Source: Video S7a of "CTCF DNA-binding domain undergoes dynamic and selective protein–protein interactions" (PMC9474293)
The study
The authors examine the domains of CTCF, a protein that helps organise chromatin, in cells and with purified proteins. One part asks how its DNA-binding domain (DBD, zinc fingers 3-7) acts on single DNA molecules.

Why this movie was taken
It is a cell-free DNA curtain experiment with purified wild-type DBD, in a region of the flowcell where DNA is dense; other movies show a sparse region and a mutant domain. Many lambda DNA molecules are lined up side by side under buffer flow. Green is YOYO-1, a dye that stains DNA; no separate protein colour is described. Imaging is by TIRF microscopy with a 488-nm laser, 100 ms exposures at 1 s intervals. By the methods, working buffer flows for 120 s, then 1 µM protein for 90 s, both at 0.4 mL/min. The frames have no clock or scale bar, and the moment protein arrives is not marked.

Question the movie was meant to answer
Does the appearance of the DNA molecules change when the protein is washed in, and if so how, when and where along them?

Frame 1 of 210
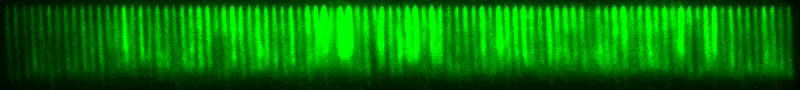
Many lambda DNA molecules are held stretched side by side by buffer flow, with no sign yet of folding or clumping. In a DNA curtain, each roughly 48.5-kb molecule is normally anchored at one end to a fluid lipid bilayer. Flow pushes the anchors against nanofabricated barriers and drags the rest of the DNA downstream. Here the sharply aligned, regularly spaced ends are probably the tethers, and the ragged, fading ends the free ones. Tension is highest at the tether and falls towards zero at the free end, so free ends fluctuate most and should yield most easily to anything that pulls DNA together. Fluctuation out of the shallow TIRF field could also dim them.

YOYO-1 intercalates along the DNA, so its signal reports where DNA is and how much. The brightest, broadest lanes probably hold several molecules, close enough for a protein to join neighbours as well as distant parts of one molecule.

The experiment asks whether CTCF's zinc fingers 3–7, which in other work contact its core DNA motif, can reshape DNA on their own. Shortening with bright accumulation would suggest compaction; uniform dimming could instead mean dye loss or bleaching. If recording began with the buffer wash, this frame is the protein-free baseline.

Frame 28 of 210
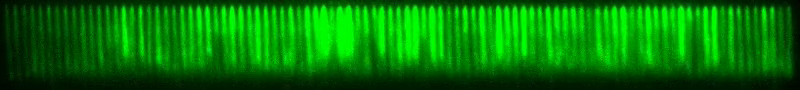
The DNA molecules remain extended under flow, with no lasting change over these 27 or so frames (about 27 s at the stated interval). Their tethered ends stay in register, while the free ends of the bundled lanes lengthen and retract by small amounts from frame to frame without net shortening. That reversible movement is what thermal motion and flow would produce in the low-tension end of a polymer, and it supports the earlier assignment of which ends are tethered. A protein holding DNA segments together should instead leave ends that stay retracted, or bright spots that persist, and neither appears.

YOYO-1 signal also holds roughly steady in the unsaturated lanes, so dye loss and bleaching are slow so far; the brightest bundles are saturated and could hide small changes. Most likely only buffer is flowing, although DBD that has bound without visibly reshaping the DNA would look the same.

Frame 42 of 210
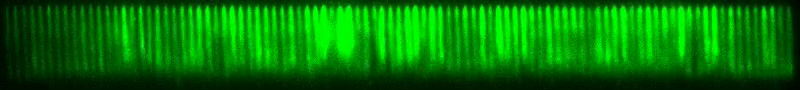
The DNA still behaves as flow-stretched polymer, with no lasting change over these 14 frames (about 14 s at the stated interval). The tethered ends hold their register, and the free ends keep wandering around the same extension, with no retraction that lasts and no bright spot that persists.

The thickest bundles add one detail. The free-end edge of one of them breaks into separate tongues, fills in, and divides again within a few seconds. Molecules sharing that lane therefore probably still move at least partly independently near their free ends, where low tension would let bridging show first. A protein crosslinking neighbours should make those ends move together and stay gathered, although saturation hides the bundle's interior.

The steady average extension also suggests that flow has not changed much, so this stretch serves as a baseline for any later shortening. Buffer alone remains the likeliest condition, but the frames cannot exclude DBD that has bound without bridging or folding the DNA.

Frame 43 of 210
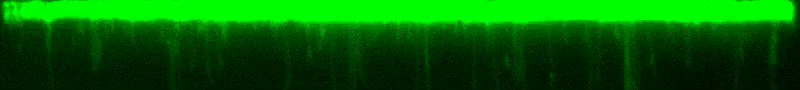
Nearly all the DNA has recoiled to its tethered ends between two consecutive frames, most likely because flow has stopped. YOYO-1 signal now fills a saturated band at the barrier, and most of the formerly DNA-filled space downstream is dark. Because signal gathers at the tethers as it leaves the lanes, the DNA has been relocated, which dye loss or bleaching would not do.

The band also spreads upstream of the line of tethers, where there was almost no signal before. A coil that is no longer dragged expands to both sides of its anchor, and anchors in a fluid bilayer can drift back from the barrier. DBD folding DNA against continuing flow should instead have kept it downstream of the tethers, so compaction is the weaker explanation.

A few faint threads still cross the cleared space, some reaching beyond the curtain's former free-end limit. They are therefore probably not ordinary curtain molecules, but DNA stuck or moving elsewhere, and do not show that flow continues. Lanes merge into one band, but saturation and overlapping coils could produce that without bridging. The switch took about 1 s or less if recording was continuous, so no order along the molecules can be read. Whether the DNA re-extends will test this.

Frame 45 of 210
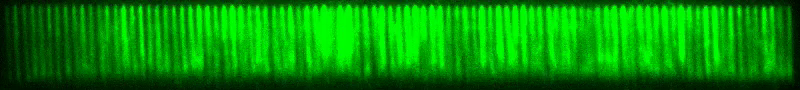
The DNA is stretched along the flow again, so the recoil was reversible. It lasted only two frames: the band at the tethers persisted for a second frame, still spreading upstream of them, while most downstream threads shortened, some ending in brighter tips. By the next frame, separate, regularly spaced lanes filled the downstream space again. The tethers therefore survived, and neighbouring molecules were not left broadly crosslinked.

This supports a brief flow stop: without drag, DNA recoils entropically, and returning flow pulls it straight. DBD binding that folded all this DNA and released it within about 1 s would need unusually fast, coordinated dissociation. A companion curtain, presumably the one given the mutant domain, recoils and re-extends in the same way at a different frame of its buffer period, so the event needs no active DBD and may be a deliberate check that the DNA is free of the surface.

The restart overshoots slightly. The free ends reach about 3–4% farther than before the stop, and YOYO-1 signal is about 20% higher along the unsaturated lanes. Faster flow on restart would stretch the DNA more and could hold it closer to the surface, deeper in the TIRF field, though a focus or illumination shift could add brightness.

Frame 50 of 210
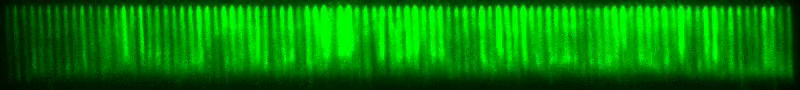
The DNA stays stretched along the flow and is settling after the restart; the collapse does not recur over these five frames (about 5 s at the stated interval). The free-end limit draws back by about 3% of the lane length, returning close to where it stood before the flow stop, while tethered ends remain in register and neighbouring lanes stay separate. Sustained drag is therefore still overcoming entropic recoil, and the overshoot at frame 45 was temporary.

YOYO-1 signal falls by about 10% over the same five frames, most clearly toward the free ends; a bright patch in one thin lane fades, and the saturated part of the thickest bundle draws back slightly. Signal and reach fall together, as expected if flow eases from an initial surge, leaving the DNA a little slacker and wandering farther out of the TIRF field. Bleaching or dye loss alone would not shorten the curtain.

No compact clump gathers as the ends retreat, so folding by DBD is not needed to explain this. The limit has only returned to its earlier position, not retreated behind it. DBD could still be present without visibly bridging DNA.

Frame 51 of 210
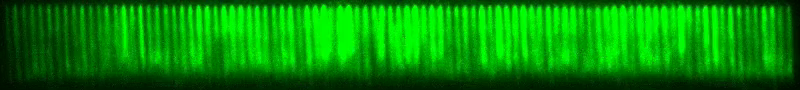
The DNA remains fully stretched, but YOYO-1 signal rises by about 9% within one frame (about 1 s), in dim and bright lanes alike and along their whole length, including toward the free ends where it had just weakened. The free-end limit moves very slightly outward rather than back, so the extra signal does not come from DNA folding toward the barrier, and it gathers in no compact spot.

Bleaching or dye loss would not reverse so quickly, so neither explains the preceding fall. A small increase in flow could stretch the DNA and bring it closer to the surface, deeper into the TIRF excitation field. However, the rise is nearly the same everywhere, and a sparse curtain that appears to come from the same recording brightens by a similar amount at this frame. A shift in focus, illumination or display is therefore at least as likely.

In a few places neighbouring lanes blend toward their free ends, but brightening and saturation can hide gaps, so this is not evidence of bridging by DBD. DBD arrival remains undetermined.

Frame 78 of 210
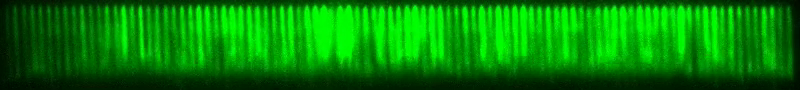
The DNA stays in its flow-stretched state for another 27 frames, with no lasting compaction. The YOYO-1 rise at frame 51 decays only slowly: about three quarters of it remains four frames later, and signal then levels off roughly 10–15% above where it stood before the flow stop. The free-end limit, by contrast, draws back slightly to its pre-stop position by about frame 60 and holds there. The DNA has therefore recovered its earlier extension while looking brighter, so the brightness probably reports height in the TIRF field, focus or illumination more than a change in the DNA itself.

Toward the free ends, bright patches form, spread and re-form differently, and neighbouring lanes merge and separate again, as expected of low-tension DNA wandering in flow. The thick bundles keep their length.

The stated washes, 120 s of buffer plus 90 s of protein, add up to 210 s, matching 210 frames at 1 s. A sparse-region clip that appears to share this recording runs longer, so the match may be partly chance. If recording began with the buffer wash, this is still buffer, and DBD should enter no earlier than about frame 121, plus any delay in the tubing. The recoil at frame 43 would then be protein-free.

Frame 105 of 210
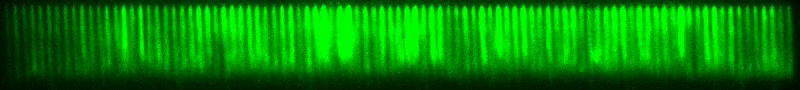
The DNA is still held extended by flow, with no lasting shortening or clumping over these 27 frames (about 27 s at the stated interval). Tethered ends stay in register, the thick bundles keep their length, and the diffuse free-end limit shows no clear further retreat, so the slight drawing-in suspected at frame 78 has not grown into a trend.

Neighbouring molecules still move separately where tension is low. One pair of lanes blends near the free ends, separates within about five frames, and later blends and separates again, while the end of a brighter lane close by draws back and partly re-extends. Lasting crosslinks should have kept such ends together or retracted.

This matches protein-free DNA, and if recording spans both washes, buffer is still flowing. The stretch is therefore probably a second baseline after the collapse at frame 43, showing that the collapse left no lasting change in extension. DBD bound without bridging or folding DNA would remain invisible here.

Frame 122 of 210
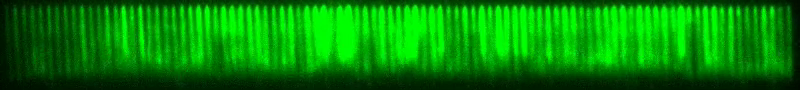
The DNA remains stretched by flow over these 17 frames (about 17 s at the stated interval), with no collapse or persistent clump. Tethered ends stay in register, the thick bundles keep their length, and the free-end limit holds its position. Individual ends still advance and retreat independently by a few per cent of the lane length, without any lane shortening steadily, so nothing yet suggests DBD pulling low-tension DNA together.

In the last frame YOYO-1 signal rises by about 3–4% across the curtain, along lanes and in the gaps between them. That is only slightly more than the usual frame-to-frame variation and could be chance, a small change in the height of the DNA in the TIRF field, or the start of a disturbance.

If recording began with the 120 s buffer wash, the protein step begins about now, so a small flow change from switching solutions would not be surprising. DBD must still travel through the tubing, so its absence from the curtain would be expected. Retraction that continues from the free ends across many lanes under flow would be the telling sign.

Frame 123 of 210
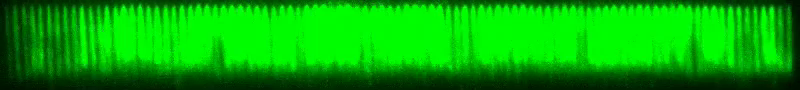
The DNA stays tethered and largely stretched, but YOYO-1 signal jumps across nearly the whole curtain within one frame, far more than at frame 51. Unsaturated lanes brighten by up to about 70%, mostly along their middle stretches, and the gaps between them brighten too. The free-end limit draws back by only about 2–3% of the lane length and no compact clump forms, so this is not compaction. The merging of lanes across the centre is probably saturation and is not evidence of bridging.

The jump falls close to frame 121, where I estimated the protein step would begin. The companion dense curtain, presumably given the mutant domain, flashes at frame 122, with a clearer retreat of its free ends. A brief slackening or pulse of flow as solutions are switched therefore fits best: lower tension would let the DNA shorten slightly and fluctuate sideways into the gaps. Movement within the TIRF field probably adds brightness.

A uniform change in illumination or display is unlikely, because the sparse curtain that seems to share this recording brightens by only about 10%. The flash thus probably marks the solution switch in the flowcell's plumbing, not DBD acting on DNA. If DBD is acting, lasting retraction should follow.

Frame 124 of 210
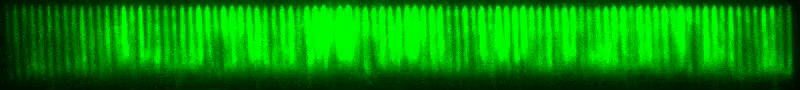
The DNA molecules are back as separate, flow-stretched lanes, and most of the extra YOYO-1 signal has gone within one frame (about 1 s). The same molecules dim along their lengths, the gaps between them darken too, and the free ends recover the slight retreat they made during the flash. Lanes that seemed merged across much of the curtain are resolved again, so the merging was saturation, not DBD joining neighbours.

The quick reversal weakens two ideas. Fresh dye should not leave so soon, because YOYO-1 redistributes very slowly on DNA in other work [PMC3799460], and DBD directly brightening the dye would have to release almost at once. Recovery of both extension and brightness fits a flow disturbance that is settling: as drag returns, the DNA is pulled straight again and fluctuates less into the gaps.

About a fifth of the excess brightness remains, so the disturbance is not quite over. It probably marks the change of solution, but it does not show that DBD has reached the curtain; lasting retraction under flow has yet to appear.

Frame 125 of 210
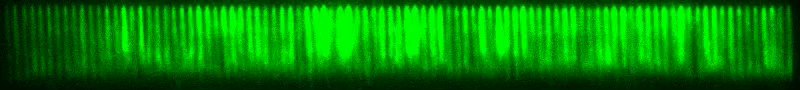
The DNA remains tethered and stretched by flow while the last of the extra YOYO-1 signal fades, returning to the level seen before the flash. Most lanes and the gaps between them dim again, the thick bundles narrow to separate cores, and the free-end limit holds, so DNA is not gathering toward the tethers.

The disturbance therefore built up over about two frames, from a slight rise at frame 122 to the peak at 123, and decayed over two more. That time course suits a flow transient at a solution switch, in which the DNA slackens and is then drawn straight, better than a one-frame change in illumination or display. A change in focus during the transient could have contributed.

One bright lane's end appears to draw back, but a dim tail still reaches beyond it, and a neighbouring lane keeps its reach. That is probably dimming plus ordinary end motion rather than folding by DBD. Protein arrival is still undetermined.

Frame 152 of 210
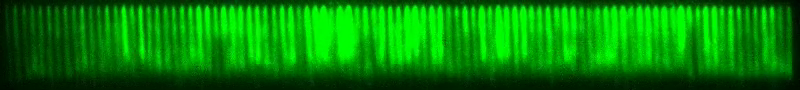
The DNA remains tethered and flow-stretched over these 27 frames (about 27 s at the stated interval), with no lasting shortening or clumping. YOYO-1 signal settles after the flash and then holds roughly steady, so the disturbance left the DNA's extension unchanged. The bright lane whose end drew back at frame 125 reaches out again, retracts and re-extends, confirming ordinary free-end motion rather than DBD folding. In a thick bundle, the free edge blunts, forks and fills in again while the bundle keeps its length, so its outermost molecules probably still move without lasting crosslinks.

If recording spans both washes, protein injection began about 30 s ago. At 0.4 mL/min, only about 0.2 mL has since flowed, so DBD may still be in the tubing or just reaching the curtain at low concentration. Alternatively, DBD is already bound but cannot yet bridge DNA strongly enough to overcome drag. Lasting retraction later would favour delayed arrival or gradual build-up; continued stability would count against compaction under these conditions.

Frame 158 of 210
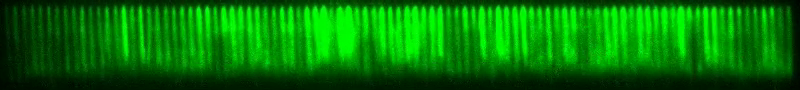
The DNA remains tethered and stretched by flow over these six frames (about 6 s at the stated interval), with no collapse or bright clump, but YOYO-1 signal drops by about 10% in the last frame. Lanes and gaps, from tether to free end, dim by nearly the same fraction, and a sparse curtain that appears to share this recording dims equally at this frame. Bleaching and gradual dye loss do not act in one step, and DBD displacing dye should depend on how much DNA is present and leave the gaps alone.

The drop nearly reverses the brightness gained after the flow was restarted at frame 45. A shift in illumination, focus or the height of the DNA in the TIRF field is therefore the likeliest cause, perhaps with a small change in flow. The visible free ends sit about 1% closer to the tethers, no more than dimming of their faint tips could produce, so this is not compaction.

One pair of neighbouring lanes still gathers into a shared patch near the free ends and separates again, so any contact there is not a durable DBD crosslink. If the frame-based timing holds, protein has been flowing for nearly 40 s, and tubing delay is still possible.

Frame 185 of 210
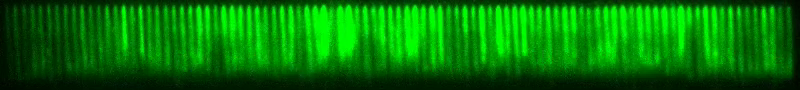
The DNA remains tethered and stretched by flow for another 27 frames (about 27 s at the stated interval), with no lasting collapse or persistent bright clump. The thick bundles keep their length. YOYO-1 signal stays at the lower level reached at frame 158, close to that of the opening frames, while the free-end limit shows no progressive retreat. The step in brightness was therefore lasting, but it did not begin any visible compaction.

Low-tension ends still move freely. One thick bundle's edge narrows to a tongue, fills in, splits into uneven tongues and closes again, so at least some of its outermost molecules are not durably crosslinked. YOYO-1 patches near other free ends also form and disperse without building up.

If recording spans both washes, protein has been flowing for about 64 s, or roughly 0.43 mL. The longer the DNA stays extended, the less room tubing delay leaves, and the case against rapid, strong compaction grows. However, the delay volume is unknown, so DBD could still be arriving, or already bound without bridging strongly enough to overcome drag.

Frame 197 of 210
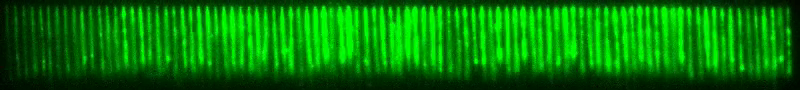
The DNA is now being reshaped, probably because DBD has reached the curtain and is drawing DNA into local clusters. From about frames 186–191, small bright YOYO-1 foci appear near several free ends, and some persist through frame 197. One early focus moves toward its tether by about 10% of the lane length over 10 s while brightening, so it gathers DNA against the flow. By frames 195–197, foci also appear farther up the lanes, including close to the tethers. Starting where tension is lowest fits bridging of nearby segments; HP1α likewise begins compacting DNA at the free end [PMC7932698].

Overall YOYO-1 signal first rises by nearly 10%. Lanes then sharpen, far more downstream than beside the tethers, and in the last frames the haze between them begins to darken, first near the tethers. Bridging or surface contact could damp DNA fluctuations; dye displacement by DBD might contribute. Refocusing could sharpen lanes too, but would not readily explain persistent, moving foci. A companion dense curtain, presumably given the mutant domain, shows no such foci or sharpening over the same frames.

Overall extension has changed little, so this is local clustering, not full collapse. Delayed arrival now looks likelier than inactivity.

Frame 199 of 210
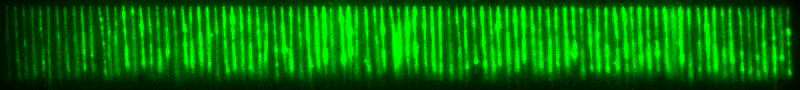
The DNA is condensing further into local clusters, and a second change now sweeps along the lanes from the tethers downstream. YOYO-1 signal and haze fall first beside the tethers, while signal in the downstream third rises by about 20% over its earlier level. Lanes thus become thin threads near their tethers and stay thick farther out; in one, a bright patch persists below a faint neck. Slack may be passed downstream as bridged segments straighten, or molecules sharing a lane may zip together from their closely spaced tethers outward. DBD displacing dye could add to the dimming.

Several foci from frame 197 hold their places near the free ends, and more beads become distinct along the lanes, including a row starting close to one tether, so clustering also reaches DNA under higher tension.

The visible free ends now reach about 5% farther downstream than two frames earlier. DBD clusters are therefore not shortening the curtain as a whole. Less fluctuation, stiffer bundled strands, or capture of the ends at the surface could all extend them. Most neighbours stay separate, but a few lanes in a less crowded group and in a thick bundle have begun to lean together, an early hint of bridging between molecules.

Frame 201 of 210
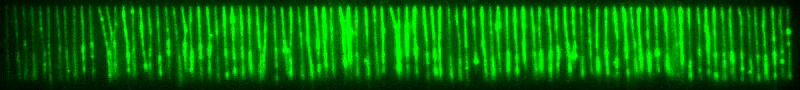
The DNA molecules are now being drawn toward their neighbours as well as into local clusters, probably because DBD has begun to bridge between molecules. Over about 2 s, several lanes lean sideways from tethers that stay in place and converge downstream into V or Y shapes, most clearly in a less crowded group. Uniform flow alone should keep lanes parallel, and a focus change would not tilt selected molecules toward each other. The slight convergence at frame 199 has therefore become joining.

The thinning that began beside the tethers has moved on into the downstream half of most lanes. In one lane the bright stretch shortens toward its downstream part, leaving a thin neck above it, while a neighbour's bright end disperses, so some contacts may still be weak or reversible.

The free-end limit continues outward, now about 7–9% of the lane length beyond its position at frame 197. Joined strands should be stiffer and recoil less entropically than single molecules, so side-by-side bridging could itself extend the DNA; sticking to the surface could do the same. Crossing or surface-stuck DNA could mimic some pairs, and persistence of these junctions will test this.

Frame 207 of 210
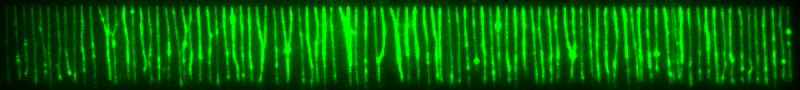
DNA molecules are zipping together and then locking into a nearly static network, which supports DBD bridging between molecules. In the less crowded group, the junction of a Y moves toward the tethers over about 2 s, then largely stays put through frame 207. It probably stops where joining more DNA would require bending the anchored arms too steeply against tension. The thick bundle's separate tongues likewise close into one tapered strand. The junctions from frame 201 persist, making chance crossings less likely, and a new one forms in the last frame when a lane's downstream part bends abruptly onto its neighbour.

Most beads and free ends now move less than at any earlier time, even in hooked shapes that flow should straighten. Multiple crosslinks could damp their motion, but DBD-mediated sticking to the surface probably contributes. The free-end limit settles about 10% farther downstream than before clustering, so local gathering and joining go with straighter, slightly longer-looking strands, not whole-molecule collapse.

YOYO-1 signal keeps falling, most strongly near the tethers. Dye displaced or quenched by bound DBD would explain this, though DNA moving out of focus could add to it.

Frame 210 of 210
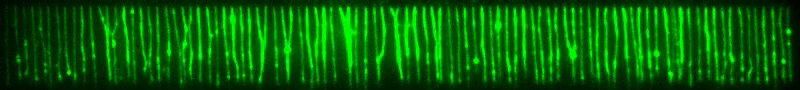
The DNA network is now almost arrested: over these last three frames (about 3 s) the beads, hooked strands, free ends and most Y junctions keep their places. The sharply bent lane that joined its neighbour at frame 207 stays bent, so that contact has held so far. At one large junction, two tethered arms still feed a bright node with a thin strand trailing downstream, and the node neither grows nor slides. One bright Y near the middle of the curtain is an exception: its junction still creeps toward the tethers, so zipping has not stopped everywhere.

Even single free ends have lost the wandering they showed until about frame 200. Bridging between DNA segments and molecules by DBD can explain the nodes, but stillness this complete probably also needs sticking to the surface. Stuck DNA would not recoil if flow stopped, so continuing flow cannot be confirmed here.

Overall, the DNA changes only in roughly the last 25 s: foci appear first near free ends, then along the lanes; thinning sweeps from the tethers outward; and neighbours join, without whole-molecule collapse. Delayed DBD arrival remains the likeliest cause, though its arrival is never seen directly.

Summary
Lambda DNA molecules, probably anchored to a lipid bilayer at a barrier, are stretched by flow; tension is highest at the tether and lowest at the free end. For about 185 s (one frame taken as 1 s), the DNA stays extended and its free ends wander. At 43–44 s nearly all of it recoils to both sides of the tethers, then re-extends by 45 s with a slight, temporary overshoot, most likely because flow briefly stopped. YOYO-1 signal flashes at 122–125 s, close to the expected switch to protein, and drops by about 10% in one step at 158 s; neither leaves the DNA shorter. From about 186–191 s, persistent bright foci appear near free ends, and by 195–197 s also farther up the lanes. From about 197 to 203 s lanes thin and dim from the tethers downstream, while visible ends reach about 10% farther. By 201 s neighbours converge into V and Y shapes; some zip together, and the network is nearly motionless at 210 s. DBD probably binds and bridges DNA segments within and between molecules, while drag, surface sticking or both prevent whole-molecule collapse.

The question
Largely answered. The DNA's appearance clearly changes: smooth, fluctuating lanes (frames 1–185) become thin, beaded, partly joined and nearly immobile strands (frames 197–210). Foci start near free ends around frames 186–191 and reach the rest of the lanes by 195–199; neighbours join from about 199–201, and the curtain as a whole does not shorten. A companion dense curtain, presumably given the mutant domain, shows a similar flow stop and a flash at frame 122 but no foci, sharpening or joining through frame 210, so wild-type DBD is the likely cause of the late change and not of the earlier disturbances. Protein is neither labelled nor marked on arrival; if it was switched in near frame 121, tubing delay could explain the late onset. The recoil (43–45), flash (122–125) and dimming (158) should not be counted as DBD effects. A sparse-region clip, apparently from the same recording, runs 25 frames longer: in several isolated molecules the free end gathers into a bright globule that moves roughly 13–25% of the lane length toward the tether, then stays, as does a Y junction.

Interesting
First, neighbouring DNA molecules zip into Y junctions, most of which then stop moving. DBD, perhaps as multimers, may bridge separate molecules, with tension in the anchored arms limiting zipping. In other work CTCF's zinc fingers mediate its clustering on DNA [PMC11194110]. I am fairly sure of bridging, less so of multimers. Protein titration and labelled DBD would test this.

Second, two changes run in opposite directions: foci start near free ends, but thinning sweeps from the tethers outward. Low tension may favour the foci, as for HP1α [PMC7932698]; zipping from closely spaced tethers, slack passed downstream, or dye displacement could produce the sweep. My confidence is moderate for the foci and low for the cause of the sweep. Varying flow, reversing DNA orientation, and end-labelling DNA without YOYO-1 would separate these.

Third, free ends stop moving slightly farther out than before, although isolated molecules in the sparse region shorten. Joining neighbours may stiffen strands and compete with folding of each molecule; surface adhesion probably adds to the arrest. I am confident of the arrest but not its cause. Stopping or reversing flow, washing with high salt, changing surface passivation, and comparing DNA densities would distinguish them.

